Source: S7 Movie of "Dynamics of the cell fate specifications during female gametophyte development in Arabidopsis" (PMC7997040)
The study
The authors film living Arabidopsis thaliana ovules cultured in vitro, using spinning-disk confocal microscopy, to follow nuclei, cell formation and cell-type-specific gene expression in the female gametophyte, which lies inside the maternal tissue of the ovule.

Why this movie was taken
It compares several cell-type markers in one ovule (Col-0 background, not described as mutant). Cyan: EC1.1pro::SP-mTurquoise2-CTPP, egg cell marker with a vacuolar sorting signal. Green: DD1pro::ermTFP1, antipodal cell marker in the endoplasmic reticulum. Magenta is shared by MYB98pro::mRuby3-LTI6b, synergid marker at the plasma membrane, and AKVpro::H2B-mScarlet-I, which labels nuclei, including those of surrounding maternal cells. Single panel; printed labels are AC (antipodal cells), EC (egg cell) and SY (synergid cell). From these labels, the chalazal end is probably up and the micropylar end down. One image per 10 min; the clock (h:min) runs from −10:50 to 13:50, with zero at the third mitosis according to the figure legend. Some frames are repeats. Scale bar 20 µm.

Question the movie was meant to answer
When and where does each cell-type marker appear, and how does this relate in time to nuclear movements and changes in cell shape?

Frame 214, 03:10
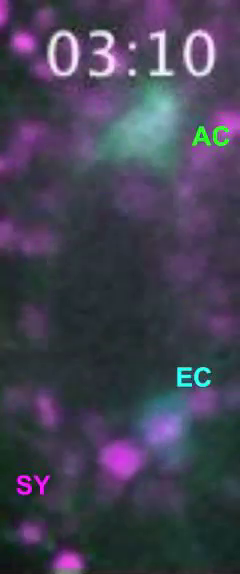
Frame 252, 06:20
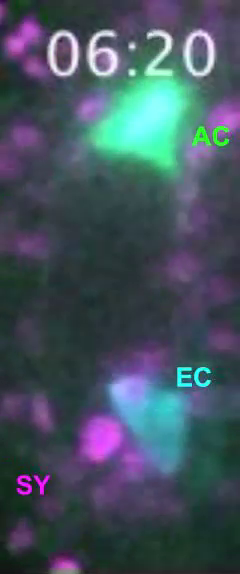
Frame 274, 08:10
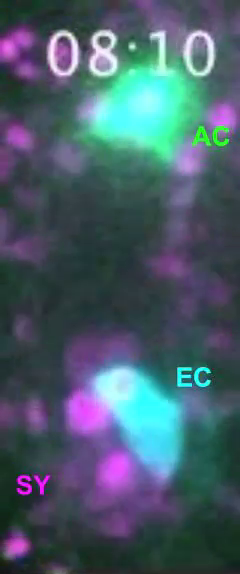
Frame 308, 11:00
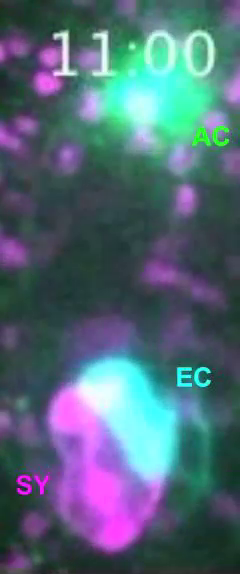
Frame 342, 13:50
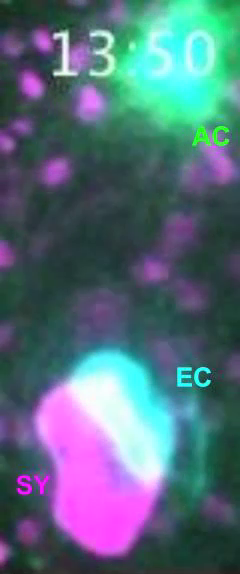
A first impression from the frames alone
The two synergids take opposite internal polarity, one with an egg-like layout. Seen: from about 06:50 to 08:50 the synergid nucleus nearest the egg moves to the chalazal end of its cell, while its sister stays nearer the micropylar tip and drifts slightly toward it. Once membrane outlines resolve (09:30-11:00), the first nucleus has a dark space on its micropylar side. The second has a dark space on its chalazal side, across the inner border. Known: mature Arabidopsis synergids usually keep the nucleus micropylar and the vacuole chalazal, whereas the egg does the reverse. Inference: one synergid is arranged like an egg although its own body shows no distinct EC1.1 signal, so nuclear/vacuolar polarity and EC1.1 expression may be separable. It could be a transient stage, a neighbour effect of the egg, or an oblique view.

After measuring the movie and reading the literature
One wild-type synergid nucleus sits unusually far inward
In one non-mutant Arabidopsis ovule, the nucleus of one of the two helper cells beside the egg moved to the inner (chalazal) end of its cell for at least two hours while a second body, probably the sister nucleus, stayed nearer the outer (micropylar) end; the source paper describes such displacement only in the myb98 mutant.

What is missing comes first. The claim of opposite polarity needs each nucleus placed along its own cell's axis in 3D, with a tonoplast marker, in several ovules. This movie cannot give that, and the count is one displaced nucleus of two synergids in one ovule.

The nuclear movement itself is real in the pixels. The nucleus the authors label SY is bright and round and can be followed from about 1:10. Between 7:00 and 7:50 it moves about 5 µm towards the chalaza and then stays until at least 10:10. Side tissue and the egg hardly move, although a small focus change at the bottom left coincides. A second compact body, probably the sister nucleus, is clear from 7:30 and shifts about 2 µm towards the micropyle. Once the membrane resolves, the first lies at about 0.87 of the cell length from the tip and the second at about 0.4, some 12 µm apart. A dark spot about 2 µm wide lies below the first nucleus; the one above the second is weak and overlaps the egg.

Wild-type comparisons are supportive but not clean. In S8 the nuclei differ by only about 1.7-5.5 µm along the axis, and in S2 the synergid nucleus in view stays low while the lobe beside the egg is empty. Against this, an S8 nucleus also moved about 6 µm in 2 h and the order of the pair reversed, and in S6 the nucleus lies mid-cell or higher before ending micropylar. So what stands out in S7 is the extreme position and separation, not movement as such. The myb98 ovule in S9 shows milder displacement with vacuoles on both sides.

The paper says wild-type synergid nuclei are always micropylar and that displacement marks myb98, where it may promote egg-marker expression. Its own Fig 3E at 9:40 prints this apparent exception without comment. Green in the displaced synergid only decays from the egg, so no EC1.1 expression is visible, though weak expression would be hidden.

The main rivals are an oblique view, a membrane junction mistaken for the sister nucleus, and an ordinary excursion with later return, which red saturation hides. I put a real positional asymmetry at about 70%. Cause and any link to fate are untested. The nearest known result is the myb98 phenotype in the source paper; the new part is one wild-type example. The most relevant follow-up, PMC10052382, could not be opened.

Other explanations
1. Oblique view or overlap, so that both nuclei have similar positions along their own axes (about 20%). For: the second synergid's chalazal border is hidden under the egg and the inner border is slanted. Against: the first nucleus lies at the top of its lobe above a dark space, and moved 5 µm while its neighbours did not.
2. Ordinary wild-type nuclear movement, with a later return (not excluded; compatible with the main explanation). For: S8 and S6 nuclei move; the brightest point in the left lobe goes down after 11:30. Saturation prevents a test.
3. The lower body is a membrane junction rather than the sister nucleus (about 15%). For: it brightens with the membrane marker and lies on the inner border. Against: compact at 7:30-8:20, separate from the bright tip spot at y about 528.
4. The chalazal body is membrane or cytoplasm (about 5% at 7:00-8:30, growing after 9:40). Against: continuous with a round nucleus seen since about 1:10.
5. Drift or focus as the full cause (<5%).
6. Egg-fate conversion (<5%): no local EC1.1 rise, strong MYB98 marker.
7. Undisclosed mutant background (low): Methods say Col-0 and S7 is not called myb98.

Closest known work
Nearest, opened: PMC7997040 (source). Same: a synergid nucleus displaced chalazally with altered vacuole layout, in myb98, where one of two synergids can gain egg markers. Different: wild type is said never to show it. What is left as new is one wild-type example, without visible EC1.1, in one cell of the pair. It also cites amp1 and other mutants with additional egg cells (those papers not opened).
PMC10980338 (opened): commentary on Susaki 2023, synergid cytoskeleton and filiform apparatus; returned passages do not mention differing nuclear positions. The paper itself, PMC10052382, could not be opened: an unchecked gap.
PMC9513470 (abstract opening only): tonoplast pump loss and nuclear localization in the female gametophyte.
PMC4221737 (abstract opening only): F-actin and gamete nuclear migration at fertilization.
No closer hit in seven searches.

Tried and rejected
Drift or focus as the whole cause: rejected. Repeated frames: confirmed and skipped. EC1.1 in the displaced synergid: only decay from the egg seen. Late return: not measurable because red saturates. The 'lower' tracker before 7:30 caught the edge of the first nucleus and was discarded; the S8 second peak at frame 168 was background and was discarded. My earlier statement that S6 agrees was withdrawn: S6 is ambiguous.

